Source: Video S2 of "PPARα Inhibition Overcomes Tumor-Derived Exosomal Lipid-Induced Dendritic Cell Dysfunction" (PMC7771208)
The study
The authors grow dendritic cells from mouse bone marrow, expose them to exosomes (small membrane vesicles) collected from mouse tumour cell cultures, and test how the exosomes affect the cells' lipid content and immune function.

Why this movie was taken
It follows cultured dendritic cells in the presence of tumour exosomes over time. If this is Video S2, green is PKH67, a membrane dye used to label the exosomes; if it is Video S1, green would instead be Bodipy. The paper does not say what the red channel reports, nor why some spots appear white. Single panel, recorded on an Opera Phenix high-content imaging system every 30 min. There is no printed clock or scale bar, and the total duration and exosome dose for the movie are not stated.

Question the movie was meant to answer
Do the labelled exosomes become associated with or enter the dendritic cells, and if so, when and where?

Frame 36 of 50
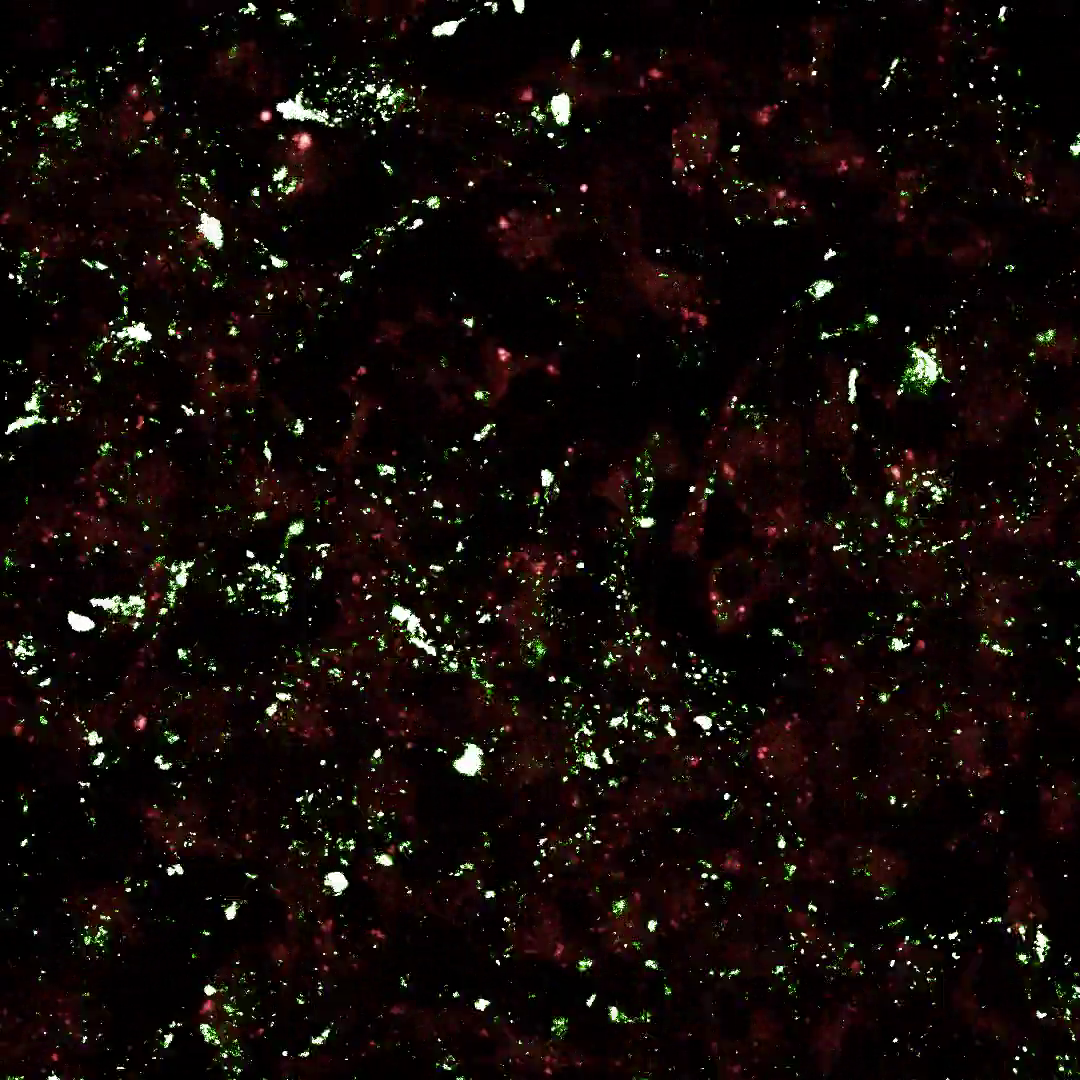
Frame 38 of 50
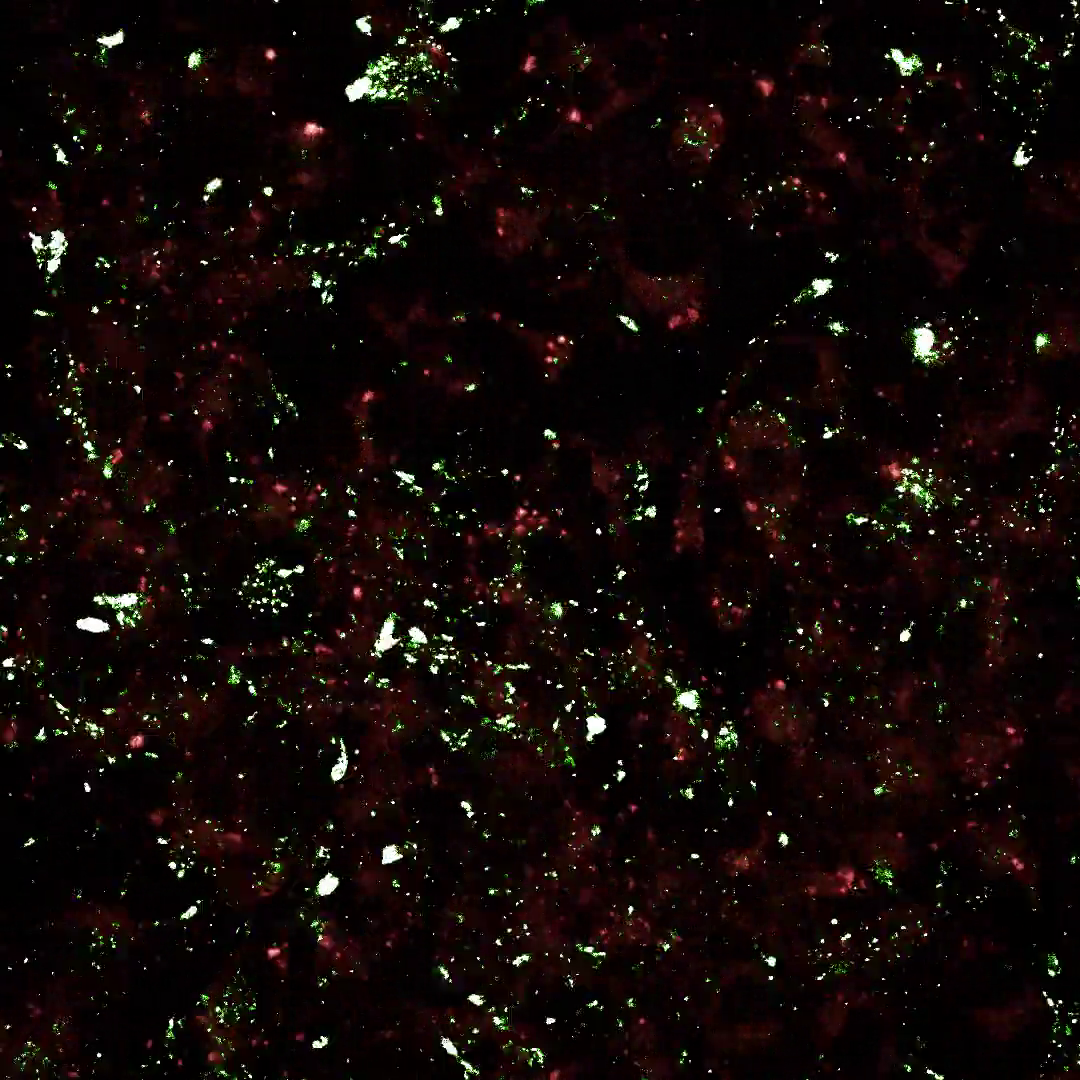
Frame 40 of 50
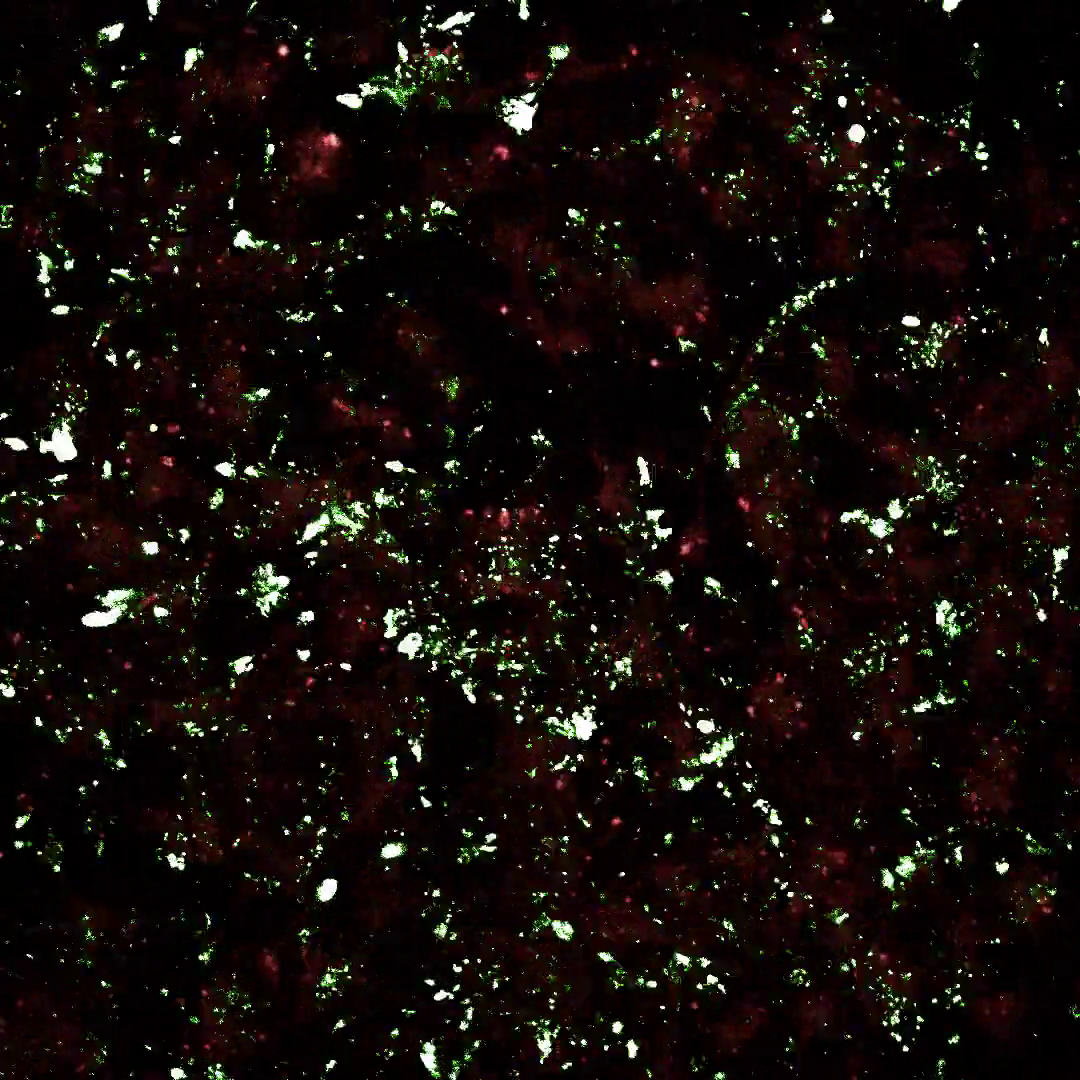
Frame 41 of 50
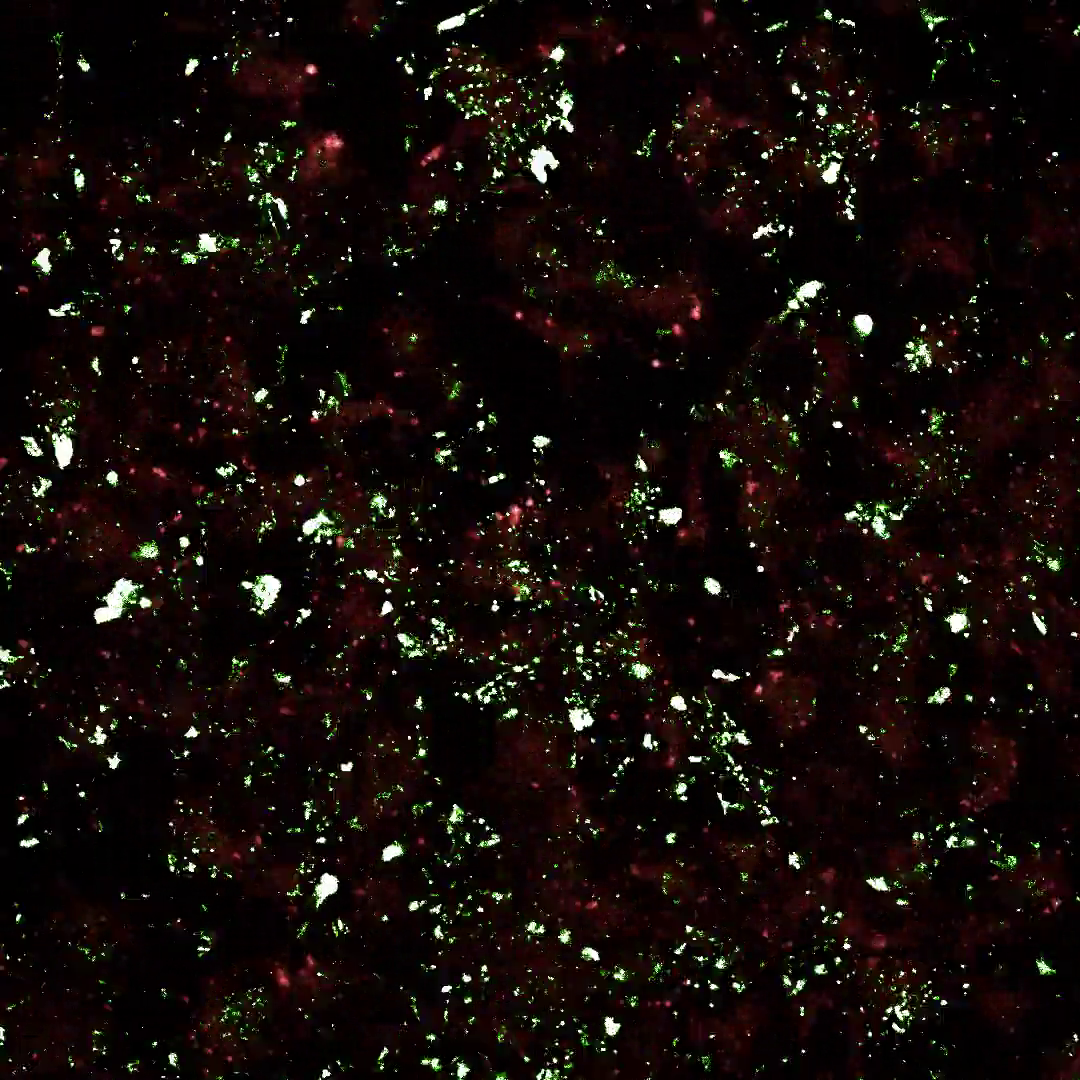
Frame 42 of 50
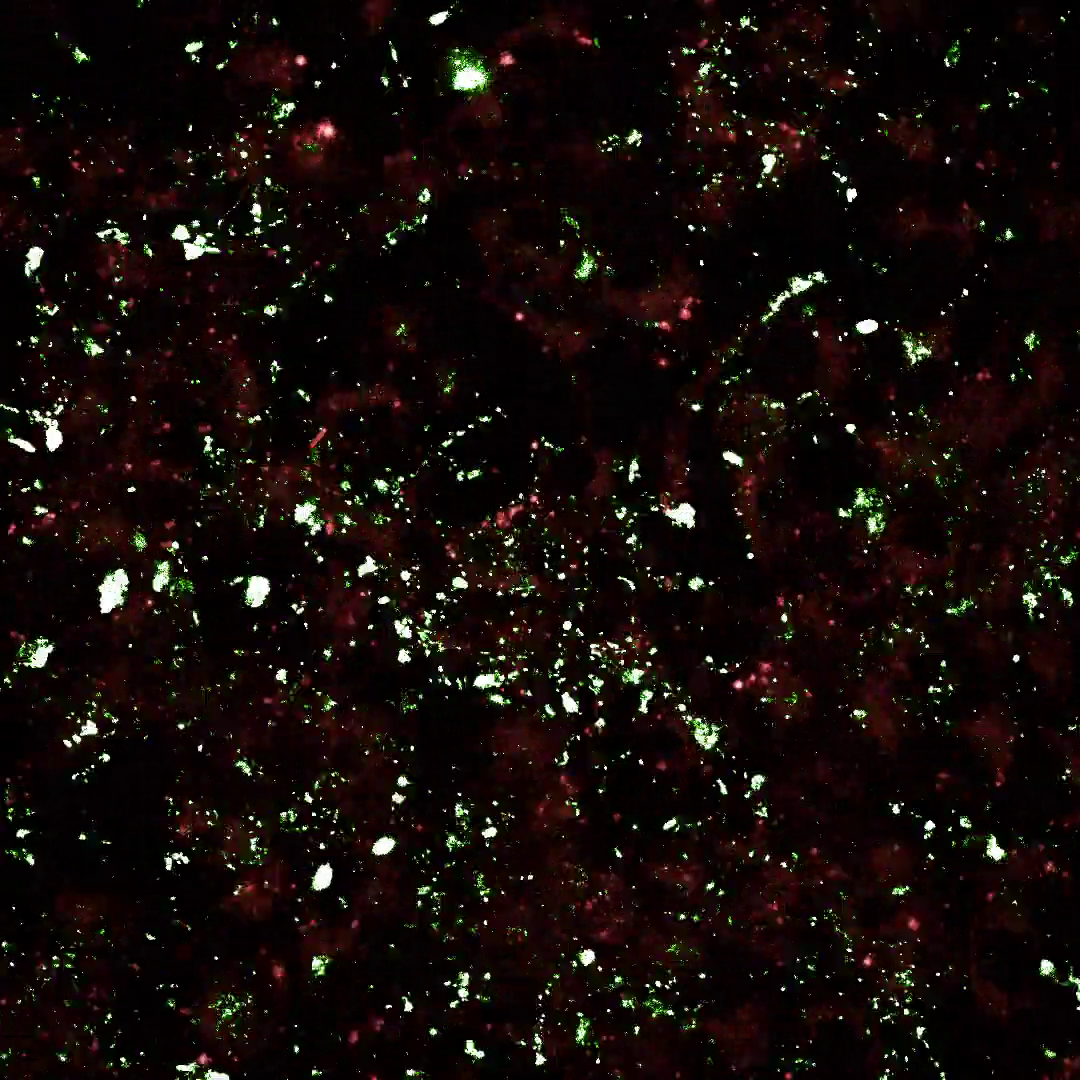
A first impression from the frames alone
A loaded cell's separate puncta condense into a solid body that then sits still in a gap poor in second-marker cytoplasm. Frames: the left-side group is a rounded patch of distinct puncta (36-39), compacts (40), and is nearly solid by 41-42. It then barely moves to 49, while most other label keeps rearranging. From about 42, the area around it and its neighbour looks dark in the second marker. This adds to my earlier 'rounded loaded cell' reading, since a healthy rounded cell should keep visible cytoplasm, though saturated label could hide it. Inference: the carrier may have died, lost or masked its second marker, shed its label as a package, or been left behind as neighbours retracted. If heavy loading precedes this, it would bear on how exosome cargo harms dendritic cells. Only one clear case is seen.

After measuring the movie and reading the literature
One exosome-loaded patch compacts and stops moving
Late in a 24-hour film of dendritic cells taking up labelled tumour vesicles, one patch of label out of about thirty shrinks from some twenty dots to one solid blob within roughly two hours and then stays put for over three hours; whether a cell died there was not tested and cannot be told from the movie.

The death of a cell cannot be tested in this movie. There is no viability, nuclear or membrane marker, and the label is clipped and drawn white, hiding any red inside it. The authors' own death assay shows no excess at 400 ug/ml. What follows concerns one patch.

Dendritic cells were filmed every 30 minutes for about 24 hours with green-labelled tumour exosomes. The first reader saw a loaded patch turn solid and then sit still in a dark gap.

The change of form is real, in 1 of 30 dispersed loaded sites. The right-hand patch is 23 pieces at frame 38 and two at frame 42, one holding 91% of the label; its spread nearly halves. Large objects elsewhere did not become more solid, so a field-wide focus or display change does not explain it.

The stillness is real for both bodies. Allowing for drift, frame 42 overlaps frame 49 by 0.62 (right) and 0.67 (left); the highest of 31 comparably labelled windows is 0.42. But the left body was compact hours earlier and merely absorbed a neighbouring patch. It is not a second condensation.

The dark gap needs correcting. It surrounds only the right body. Red there fell from frame 15, was low by 34-36, and partly refilled at 48-49. The gap came first, so condensation did not cause it. The site lost more red than almost any other red-rich site, though a cell walking away would look the same. Across the field, more label goes with slightly more red, so loading does not generally strip red.

I give about 40% to a loaded cell that rounded and died or was dying. Rivals are a living rounded cell with endosomes gathered centrally, known in activated phagocytes, and a shed or extracellular clump, since the dye labels non-vesicle material too. Cause and mechanism are untested. The other movie has no exosome label and cannot serve as a test.

The paper plots whole-field spot counts and bulk measurements, and its still images show no such event. The nearest paper reports that tumour exosomes can kill mature dendritic cells. What remains new is a description of one event. Raw unsaturated channels and a viability dye would settle it.

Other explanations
1. Living rounded cell with endolysosomes clustered near the centrosome, about 25%. For: known in activated phagocytes (PMC10354229); compaction is gradual; the death assay is negative. Against: over 3 h without re-spreading or migration and no visible red cytoplasm around the right body, although red inside it is masked.

2. Label shed as a package, or vesicle/dye material gathered outside a cell, about 20%. For: solid white bodies appear throughout, even at frames 3 and 7; lipophilic dyes label non-vesicle material (PMC5699187); the left body was compact hours earlier. Against: the right body forms in place from dots in a rounded outline.

3. Display or focus artefact, about 5%. For: saturation, white display and heavy compression can merge dots. Against: spread halves, overlap is uniquely high, and median solidity of large objects elsewhere does not change.

4. None of these, or a mixture, about 10%.

Gap only: neighbours retracting, or the resident cell leaving, explains the gap preceding condensation and refilling at 48-49. It cannot be separated from red loss without a membrane marker.

Compression dimming red beside saturated objects: rejected, since 85 solid-body detections have a median surrounding-red percentile of 45, with 13% below the 10th.

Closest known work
NEAREST, PMC11347305 (passages read): glioblastoma exosomes load bone-marrow DCs with lipid and reduce viability of mature DCs over 24 h, attributed to ferroptosis; PKH67 uptake shown over 0-4 h. Same: DCs, tumour exosomes, PKH67, lipid, 24 h. Differs: population assays. What is left as new is only a one-case, frame-by-frame description of label compacting and stopping; its link to death is unproved.

PMC10611922 (passages read): pyroptotic corpses lose soluble cytosol yet keep organelles including lysosomes. Same: labelled organelles could persist in a corpse. Differs: pyroptosis, no exosomes.

PMC10354229 (passages read): endolysosomes gather into a pericentriolar cloud in activated phagocytes. Same: dots to central cluster. Differs: living cells, LPS or starvation.

PMC12528690 (passages read): dying adherent cells retract and leave attached membrane. Same: retraction. Differs: induced apoptosis, other cell types.

PMC5699187 (passages read): lipophilic dyes including PKH67 bind protein and lipoprotein contaminants.

PMC7293335 and PMC8741769: openings only.

Eight searches found no film of this sequence in exosome-loaded DCs.

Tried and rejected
Field-wide condensation at frames 40-42: median solidity of large objects stays 0.71-0.79. Compression dimming near saturated bodies: rejected. Loaded areas generally losing red: rejected, the relation is weakly positive. Other candidate sites: (870,525) lumps gather and break up, (349,88) a solid front beside dots keeps changing, (605,735) a transient lump; (45,425) a large lump moves towards the edge and keeps changing. Red inside the body and conservation of label: not measurable, because the label is clipped. The left body as a second clear condensation: rejected, it was compact earlier.

